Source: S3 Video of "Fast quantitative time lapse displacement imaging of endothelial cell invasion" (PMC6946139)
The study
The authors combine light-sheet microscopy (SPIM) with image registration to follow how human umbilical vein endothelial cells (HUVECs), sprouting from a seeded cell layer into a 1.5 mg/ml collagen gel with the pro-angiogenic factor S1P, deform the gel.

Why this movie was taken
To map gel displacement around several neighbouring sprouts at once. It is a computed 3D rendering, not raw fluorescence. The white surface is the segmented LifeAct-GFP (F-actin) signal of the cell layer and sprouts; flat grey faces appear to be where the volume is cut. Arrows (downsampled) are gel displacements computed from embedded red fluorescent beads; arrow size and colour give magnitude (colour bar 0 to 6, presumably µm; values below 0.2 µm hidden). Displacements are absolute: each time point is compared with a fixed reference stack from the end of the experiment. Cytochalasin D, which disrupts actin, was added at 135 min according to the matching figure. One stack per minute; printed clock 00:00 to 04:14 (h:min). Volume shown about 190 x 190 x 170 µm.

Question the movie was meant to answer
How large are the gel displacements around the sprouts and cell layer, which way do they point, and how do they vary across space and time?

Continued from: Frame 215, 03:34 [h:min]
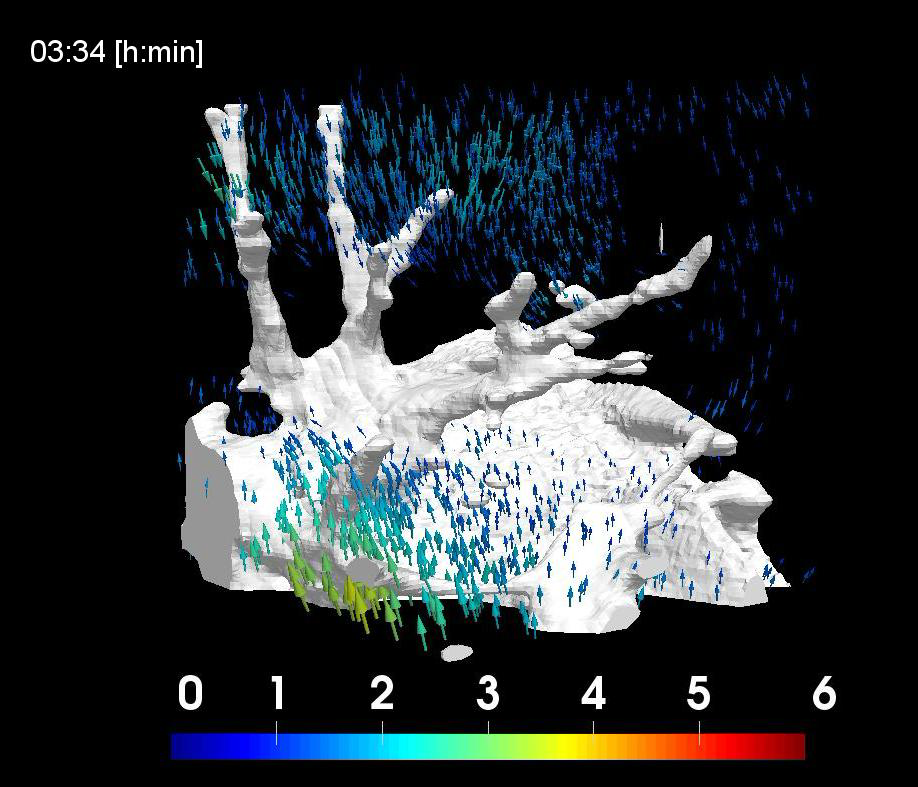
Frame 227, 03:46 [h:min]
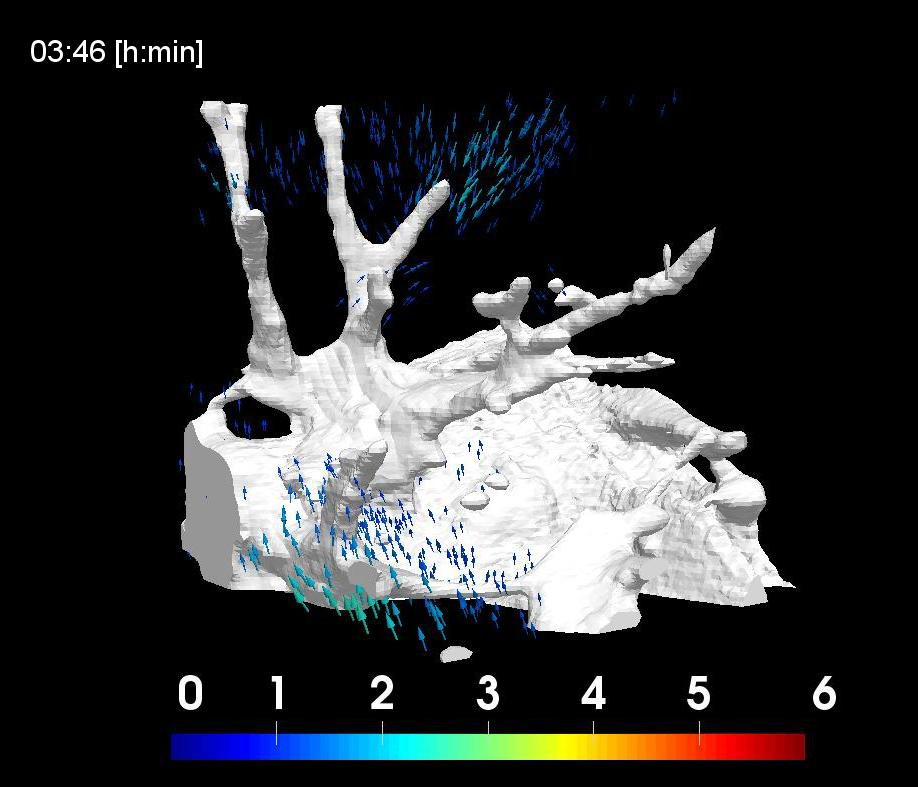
The slender sprout's side branch emerges as a small contractile unit as the broad gel field releases. Gel beyond its tip stays displaced inward by about 1.5–2, turning gradually to align with the branch. From about 03:42, gel behind the branch is displaced weakly the opposite way, so collagen converges on it from both ends. The branch stays straight and extended, so it is probably still anchored, with residual actomyosin tension along its axis. The wider field may have hidden this pattern until now, though uneven gel recoil could mimic it.

Elsewhere, unloading is steady: the near-edge peak falls from about 3.5 to 2–2.5, and displacement around the oblique sprout and far layer mostly drops below cutoff. Inward displacement beside the thick sprout's upper part falls to about 1–1.5, so its earlier rise was only brief.

The central buds replace their finger with two diverging arms while nearby displacement fades, again showing that actin can reshape a tip with little measurable pull.

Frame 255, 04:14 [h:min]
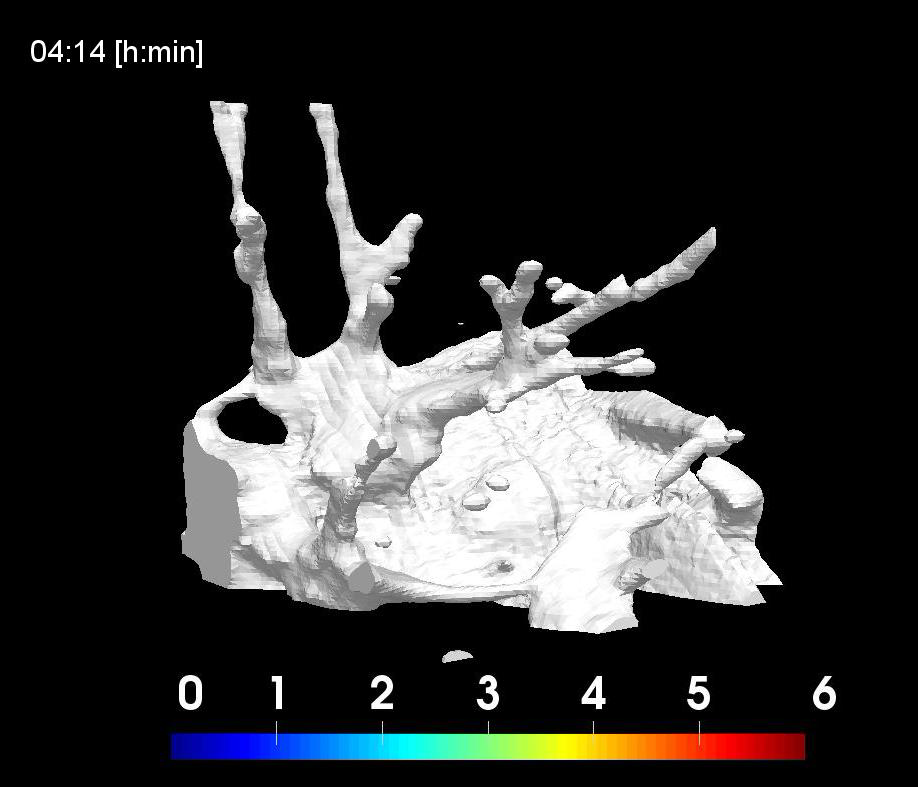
The last measurable pull fades, and the slender sprout's side branch lets go and retracts. Inward gel displacement beyond its tip falls from 1.5–2 to about 1 by 03:51, while the branch is still long. It then shortens, mostly by 04:00, to a blunt stub as that displacement drops below cutoff. Falling tension followed by withdrawal suggests weakened tip adhesions, and supports the branch having been anchored and pulling.

Near-edge displacement declines to about 1.5 by 03:55, then almost vanishes by 04:00. Small arrows by the far-side bud last until about 04:07.

Zero displacement here means the gel matches its end-of-experiment reference, so it must occur whether or not the cells are force-free. Any remaining pull is invisible, and earlier displacements may be underestimated.

The sprouts still stand, though the thick one's upper neck thins. The central buds' arms lengthen into a clear Y, so cytochalasin D has not abolished actin remodelling; reshaping continues without measurable gel movement.

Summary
Endothelial cells invade collagen by extending actin-rich sprouts, which grip fibres through adhesions and pull with actomyosin while staying joined to the layer. At 00:00 gel beyond most tips is displaced outward by 1–3 µm, but by 00:15 much of it points toward the layer. From then until 02:15, load shifts between sites. The layer's near edge often exceeds 5 µm, and individual sprouts pull, release and reshape: the upright sprout strengthens by 00:34 and collapses to a stub by 01:06, and gel at that stub is loaded again by 01:51; the forked side sprout retracts by 01:21 and sends out a new finger by 01:55; the central buds beside them grow with little pull. Displacement falls before cytochalasin D is due and is higher again at 02:15. After a plateau to about 02:26, the near edge unloads to about 3–4 µm by 03:17 and almost nothing by 04:00, consistent with actin loss, although displacement must reach zero near the reference. The sprouts remain standing, and the slender one lengthens until it meets the top of the imaged volume by about 03:30.

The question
The movie answers this partly. Displacements are mostly 1–3 µm around sprouts, with local peaks of 4–5, and reach about 6, the top of the scale, at the layer's near edge. After the early reversal, gel beyond the tips mostly points back toward the layer while gel at the near edge points outward, so collagen converges from both ends (00:59, 02:15). Peaks shift over tens of minutes, then both fields shrink (03:17) and vanish (04:14). At 00:15 and 02:15 the cell surface itself jumps by as much as it normally changes in about 8 and 15–20 minutes, so recording was probably interrupted; those two steps have no reliable duration and may include gel disturbance. The 00:00 outward field also remains ambiguous. With neighbouring fields overlapping, one end reference and no untreated control here, force cannot be assigned to single sprouts, and residual pull stays hidden.

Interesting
1. The gel is loaded both at sprout tips and at the layer's near edge. In fibrin, endothelial sprouts showed a peak of 1–3 µm at their tips (PMC11711618). Here the study's companion surface map also gives more than 4 µm at the slender sprout's tip from 00:15 to about 02:00, but the largest arrows lie at the near edge, around a short near-side column. That column or follower cells may pull there, or tension from several sprouts may add up. Confidence is moderate for the pattern, low for the cause. Laser-cut single sprouts, or inhibit myosin locally, and map the recoil.

2. Sprouts extend and reshape as pull falls. After 02:15 the slender sprout lengthens by very roughly 20 µm while gel displacement around it declines by only 1–2 µm, and the central buds form a Y by 04:14. Protrusion may need less intact actin than traction does, or sprouts may stretch once tension is lost. Confidence is moderate; the surface is thresholded. Image membrane, F-actin and myosin across cytochalasin doses.

3. Sprouts let go in different orders. The forked sprout shortens while its pull rises, and the last stub forms after the pull has gone (01:06–01:21); the slender sprout's side branch loses pull first and withdraws afterwards (03:51–04:00). Contraction may tear adhesions loose in the first case and weakened adhesions may come first in the second. Confidence is low, with one case each and the second close to the reference. Image paxillin with displacement over many untreated retractions, using a separate relaxed reference.

